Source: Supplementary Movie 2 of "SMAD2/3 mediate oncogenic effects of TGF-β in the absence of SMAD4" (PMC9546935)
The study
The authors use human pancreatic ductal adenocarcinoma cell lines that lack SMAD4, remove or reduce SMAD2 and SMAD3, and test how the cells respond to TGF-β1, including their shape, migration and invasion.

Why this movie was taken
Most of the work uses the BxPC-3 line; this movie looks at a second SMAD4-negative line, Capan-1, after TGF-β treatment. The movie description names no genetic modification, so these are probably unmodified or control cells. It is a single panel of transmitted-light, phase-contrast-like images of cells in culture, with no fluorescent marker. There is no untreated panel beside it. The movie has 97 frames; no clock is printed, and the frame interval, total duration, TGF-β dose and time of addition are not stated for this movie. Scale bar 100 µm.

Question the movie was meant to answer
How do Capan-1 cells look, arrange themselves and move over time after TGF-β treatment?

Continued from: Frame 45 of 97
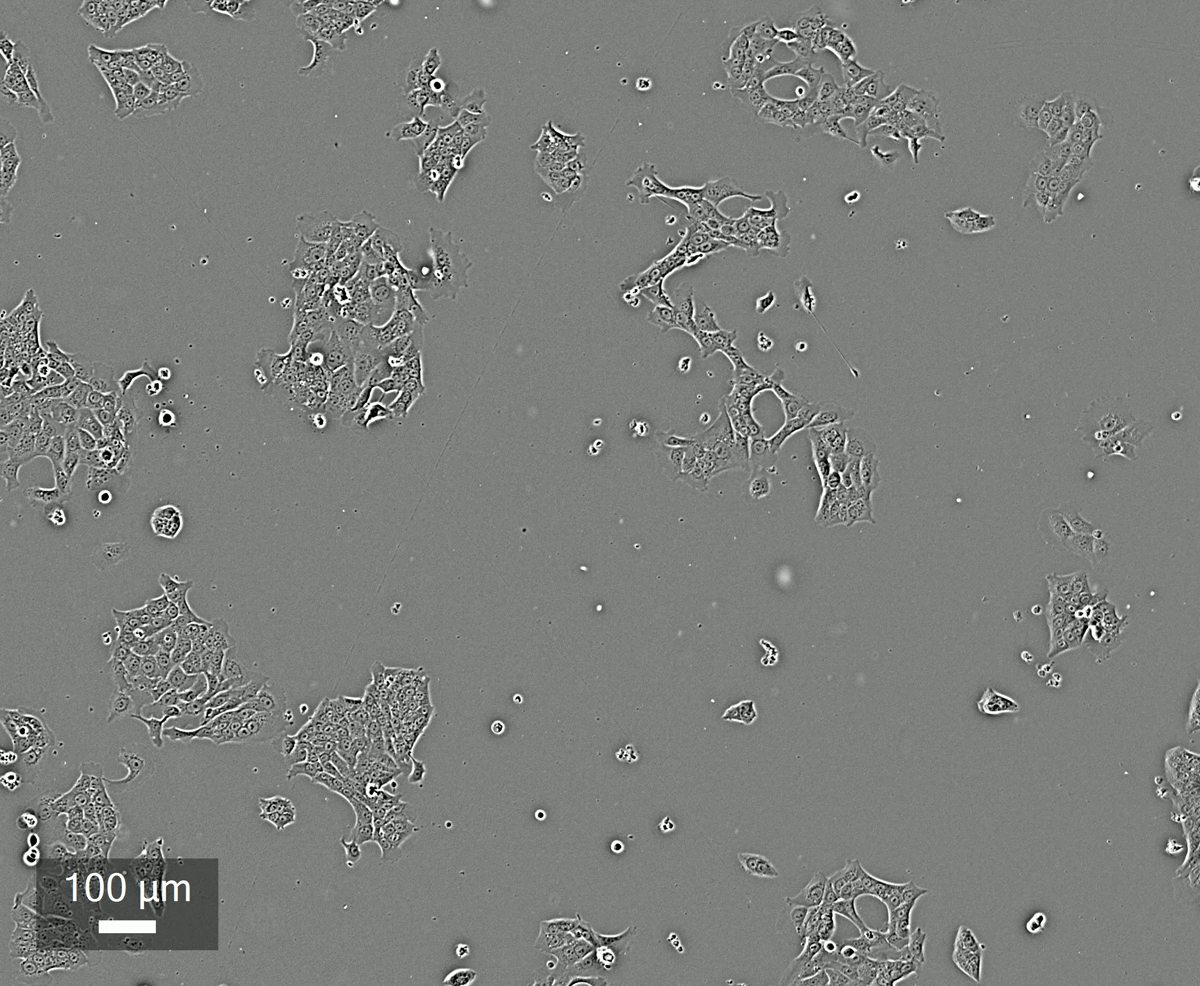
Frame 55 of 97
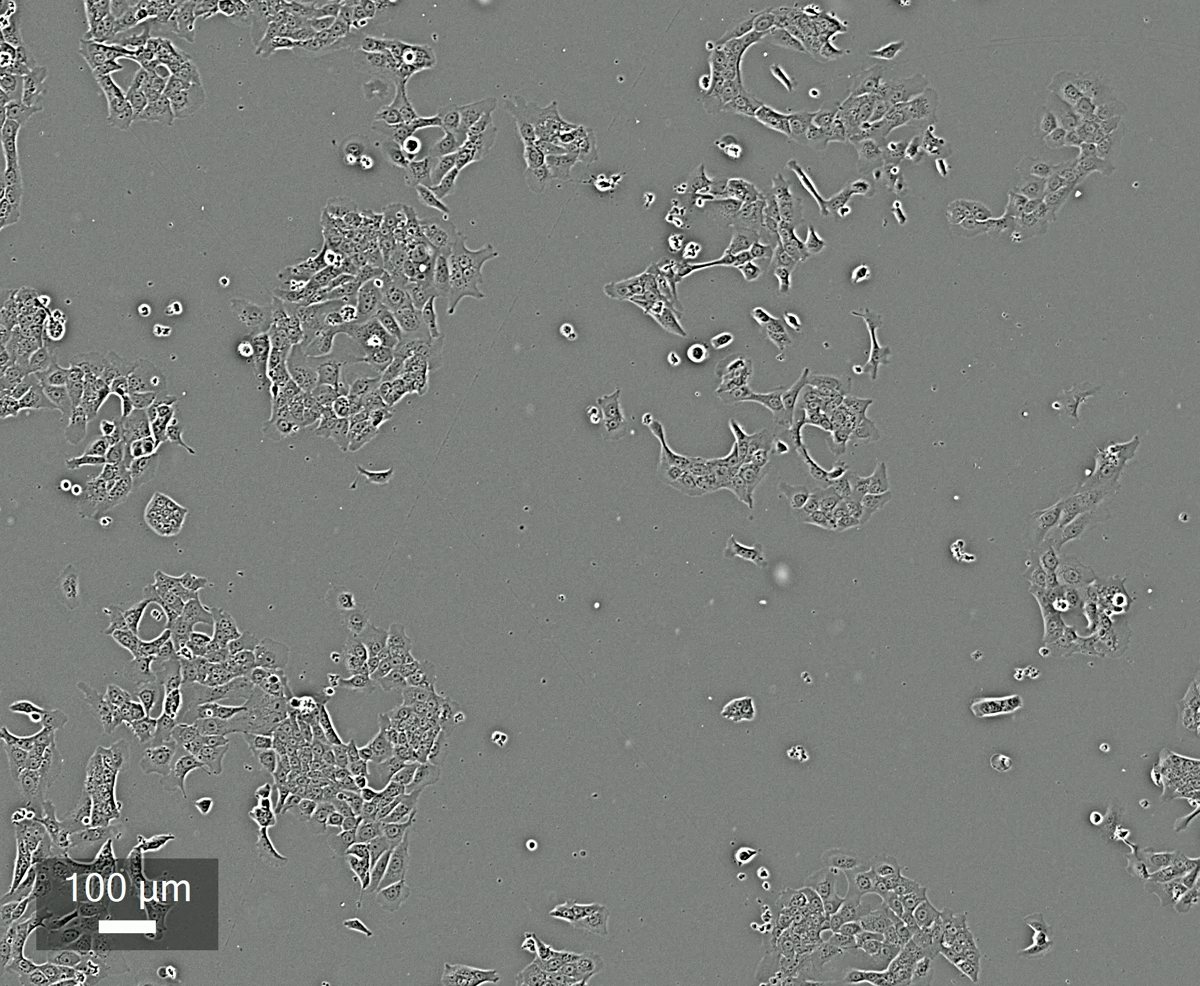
Capan-1 cells are now breaking junctions as well as stretching them, so the central network fragments while other islands still fuse. A piece pulls off the lens-shaped island within about three frames; that island then bunches into thick, bright cells and loses its link to the cluster below. The cluster's hole widens until its rim splits, leaving bowed remnants. Thin bridges probably fail where traction concentrates on few contacts, though rounding or death could also weaken them.

The topmost ring opens, and short single cells gather beside its right-hand neighbour late in the interval. Below the island left of centre, a pointed edge cell precedes a lone crescent cell, probably released from it.

Cohesion persists elsewhere: the lower-right sheet refills its hole and spreads, the two lower-left islands join early, and groups at right link into chains. The joined lower-left sheet later opens a deep gap, showing that fusion and tearing coexist. Scattering is now clearer but local, consistent with a partial TGF-β response yet not proof of one.

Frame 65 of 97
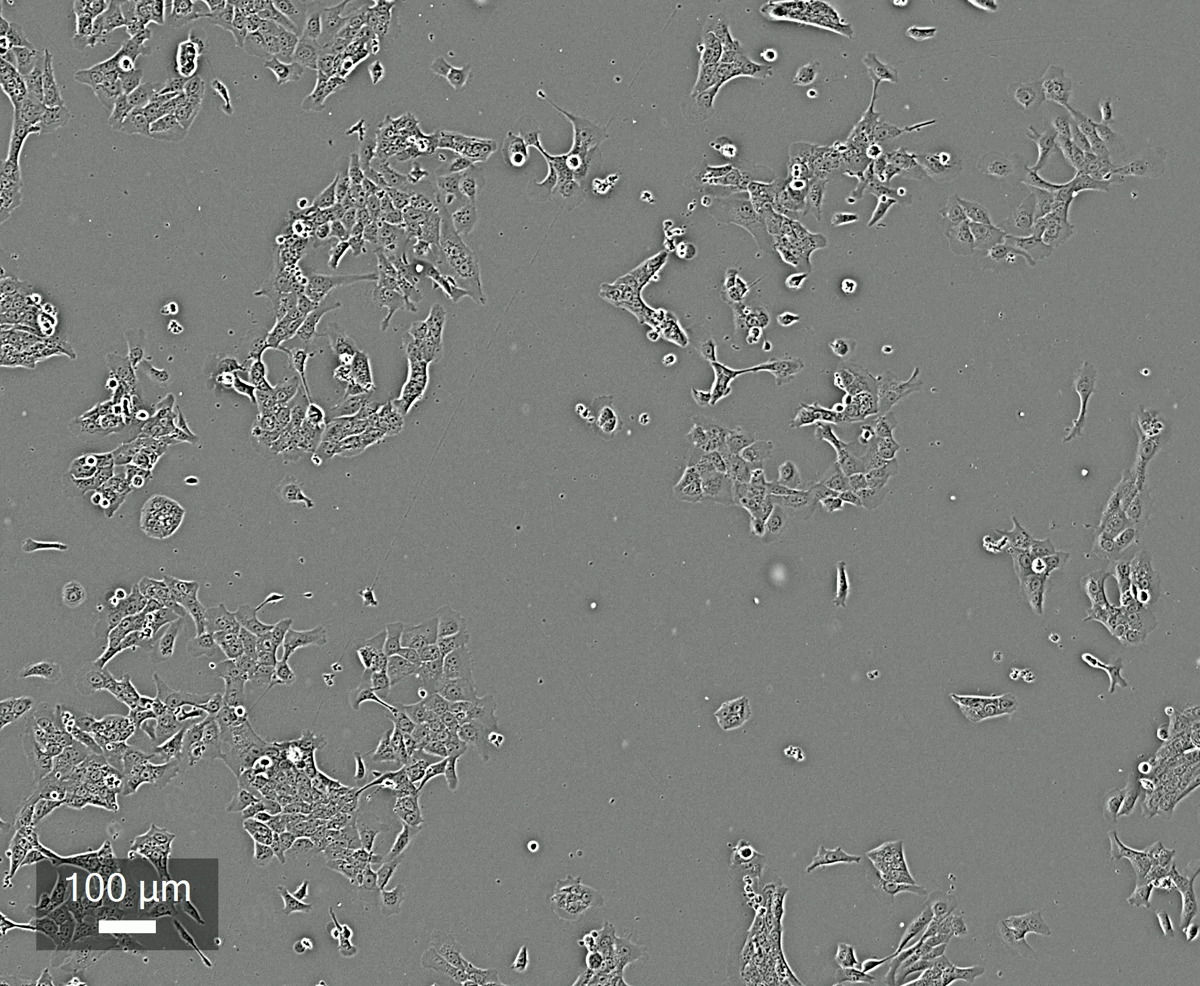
Capan-1 islands are now tearing into smaller cohesive pieces more widely, while broken edges keep finding new partners. The lower-right sheet, which had just refilled its hole, opens again within about three frames and splits soon after into a narrow column and separate groups. The island left of centre hollows out: its right rim thickens into a strap by mid-interval, then breaks away above, while its upper edge fuses with the neighbouring group. Contractile edge cells probably pull holes wider once junctions yield.

Single-cell release is clearer too. The left-edge patch divides into two clumps, and a cell stretches from the lower clump over a few frames, then lies apart as a spindle.

Tearing remains reversible: the central bowed remnants rejoin early into a sheet, which later sheds a three-armed group. One compact island below the left-edge patch stays intact throughout, so responsiveness varies. Mobile yet adhesive cells fit a partial mesenchymal state, still without proof that TGF-β caused it.

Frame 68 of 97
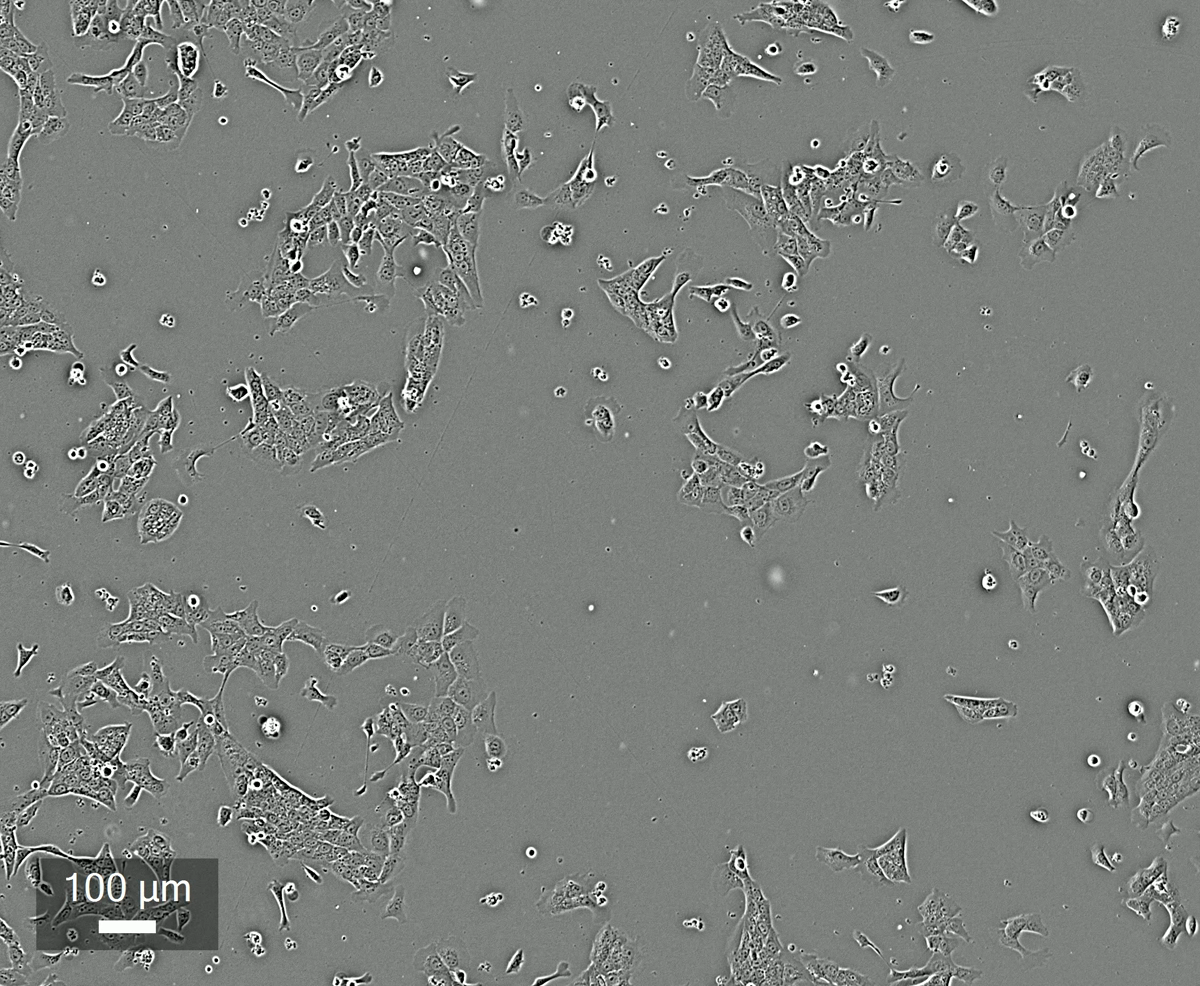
Capan-1 islands are now splitting at their narrow links, although the resulting fragments mostly remain cohesive. The left strand of the hollow island left of centre is stretched, then gives way by the third frame, leaving an upper sheet and a lower bowl. The strap at its right also lets go of the bowl and comes to lie against the upper sheet. The central sheet thins to a bridge, then parts into a bowl and a column, while the upper-right network opens into a thin arc and breaks into several groups in the last frame. Traction is probably concentrated on the few junctions in each neck.

From the bowl's left edge, a crescent cell moves out still trailing a fine thread, probably a retraction fibre, so it is being released by crawling away.

At lower left, the right-hand group extends an arm that rejoins its neighbour across a gap, even as the dense sheet's upper edge draws back into a taut line and leaves a bright, rounded clump behind, possibly dying cells. From frame 67, small rounded bodies that had rested in place shift across the whole field and begin to increase. The culture was therefore probably disturbed, which could carry in loose bodies and add strain to weak links. Adhesion is therefore weakened or labile rather than lost, and TGF-β's contribution remains untested here.

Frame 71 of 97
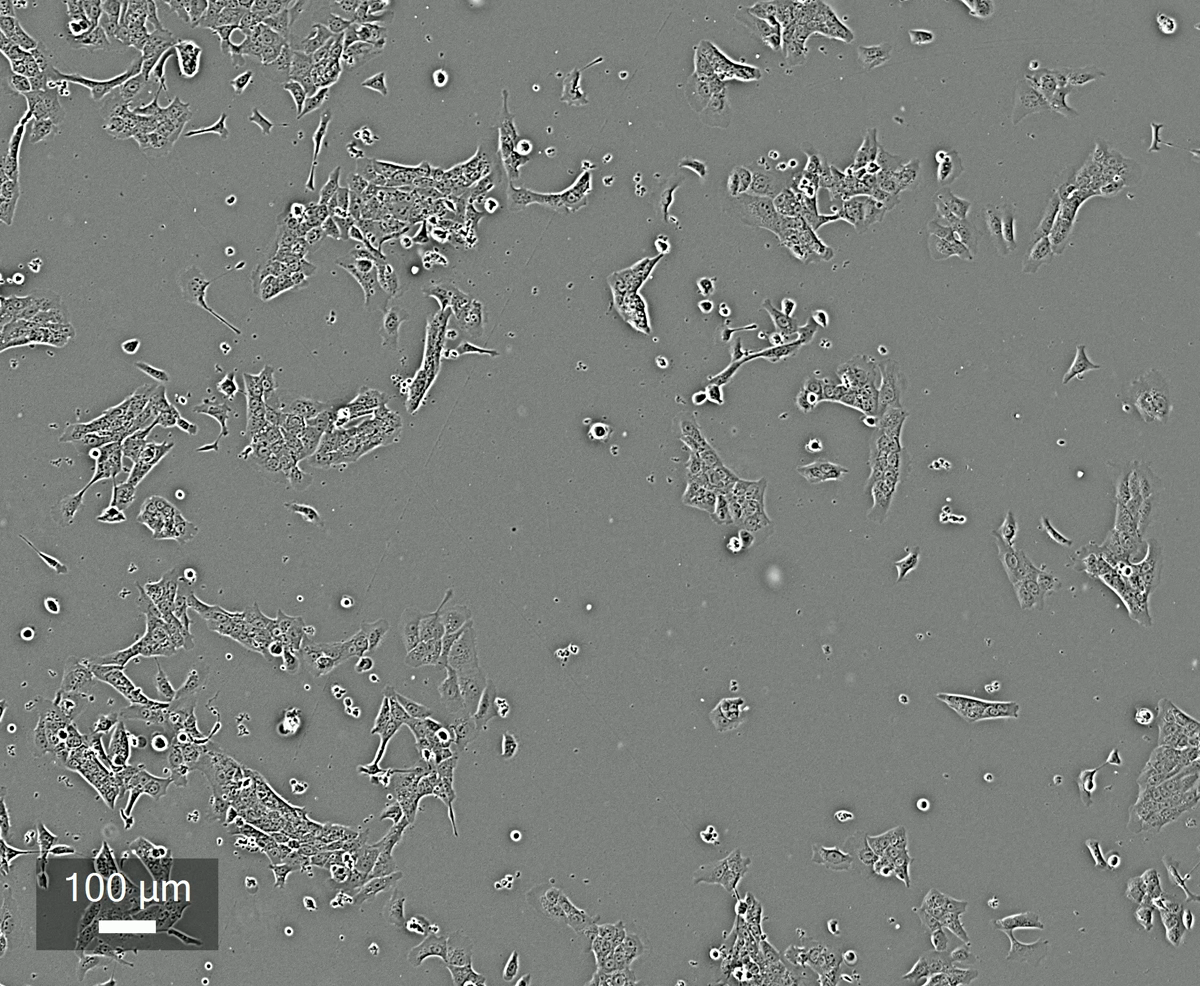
Capan-1 cells are completing separations along their stretched links, and the pieces then recoil into compact groups. The far-right stalk thins to a thread within a frame and is gone by the next: its upper pair of cells is left alone and spreads, while the lower part shortens into its group. The V-shaped island loses its thin right arm by the third frame and draws into a dense wedge, with rounded cells left beside it. Actomyosin tension probably pulls the freed edges in once cadherin contacts yield.

Bridging shows release most directly. The central bowl sends out a slender arm of two cells in single file that reaches the edge of the neighbouring column, then breaks by the last frame; a polygonal body with at least two nuclei lies in the gap, probably the same pair, let go at both ends but still joined to each other. The strap leaves the upper sheet but stays joined to a lobe pulled from it, so cells are exchanged between islands.

Joining continues: two groups beside that sheet link into a crescent. The lower-left reconnection, however, breaks almost at once, showing how short-lived new contacts can be. The cause remains unassigned.

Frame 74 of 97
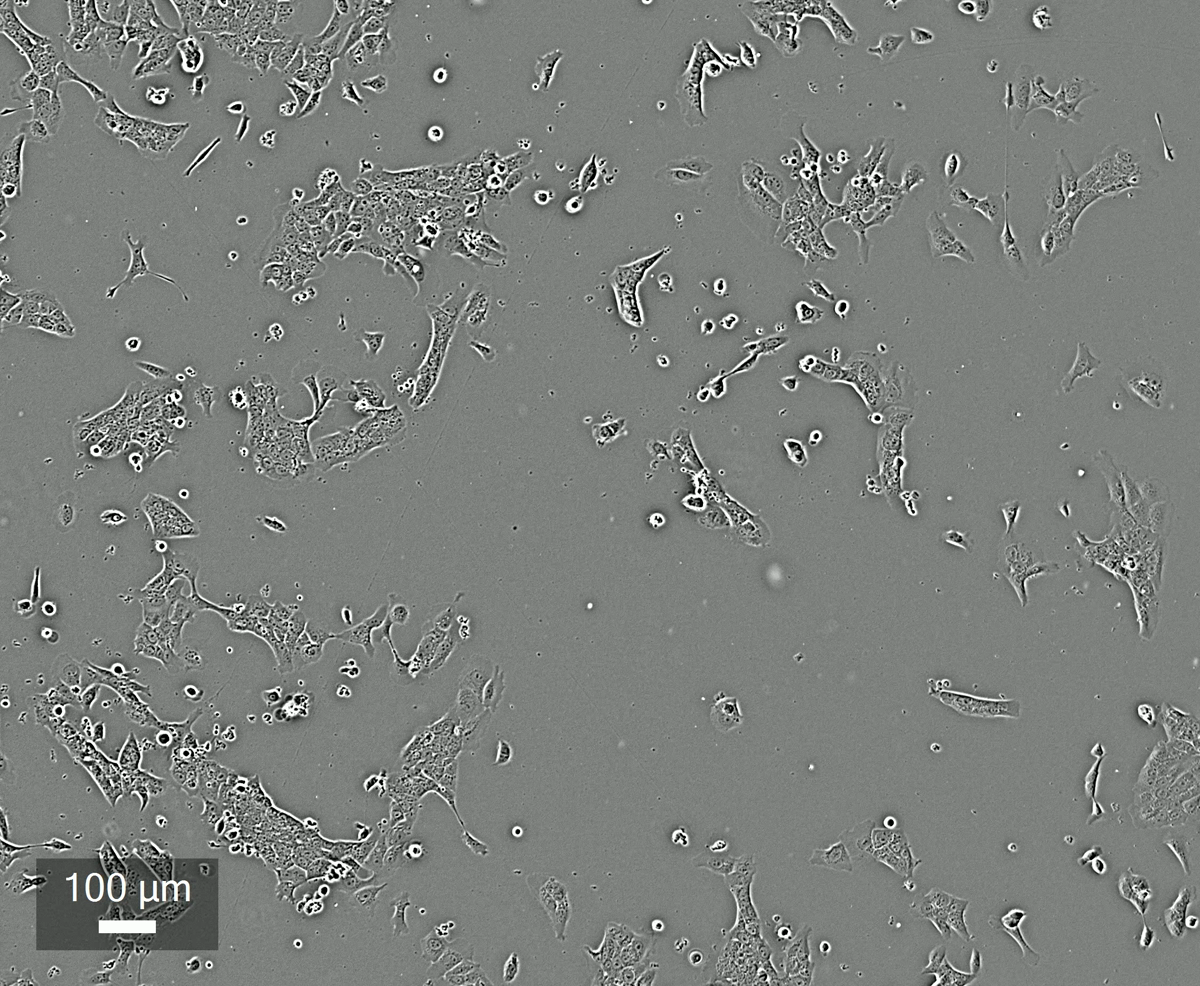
Capan-1 cells are remodelling mainly at their free edges, where strands let go and stretched groups pull in. At lower left, the strand enclosing the triangular hole releases at its lower end within a frame, then separates as spindle-like cells; the sheet behind it closes into a solid column that still trails one cell on a thin tail. The branched island at left retracts its legs by the third frame and becomes a compact patch. Actomyosin contraction probably draws these groups in once substrate adhesions or junctions yield.

New contacts remain fragile. The crescent beside the upper sheet collapses within one frame into rounded and separate cells, while its upright partner joins the sheet's corner. In the upper-right group, a cleft deepens from the upper edge, while a separate round hole beside it opens within a frame and has nearly closed by the last, so tearing and sealing proceed side by side.

At lower left, a chain loses its link to the ring below but reaches the group on its other side through a slender bridge in the last frame. This is continued partner exchange, not full dispersal; whether TGF-β drives it remains untested here.

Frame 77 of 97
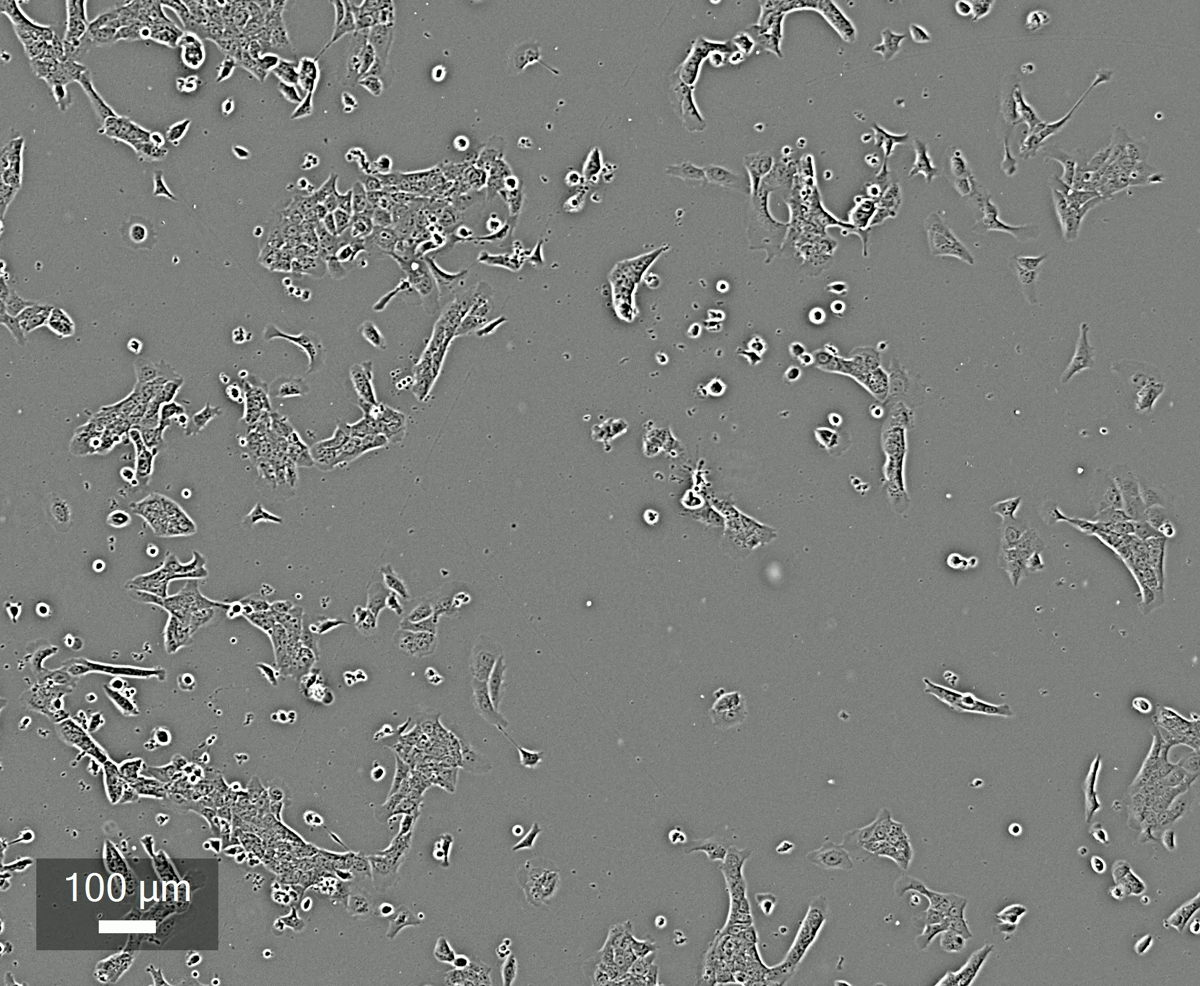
Capan-1 cells are still trading neighbours: weak links fail while nearby edges make new contacts. At lower left, the upper strand of the ring comes away from the dense sheet within a frame, splits, and by the end draws into a straight, thick strap. The opposite limb meanwhile meets the sheet's end, so the ring opens on one side as it fuses on the other. The chain's new slender bridge breaks at once, leaving elongated cells between the groups, yet its older link persists, so junction strength probably varies along one chain.

Release also continues at free edges. The column sheds its two top cells side by side, still joined to each other, and the bowl's slender inner arms give way to separate elongated cells.

Polarity remains reversible: a long-legged single cell at left retracts and rounds within three frames, perhaps for mitosis or through lost adhesion. At the top, two groups link end to end, so cohesion is weakened rather than abolished, with TGF-β's role still untested.

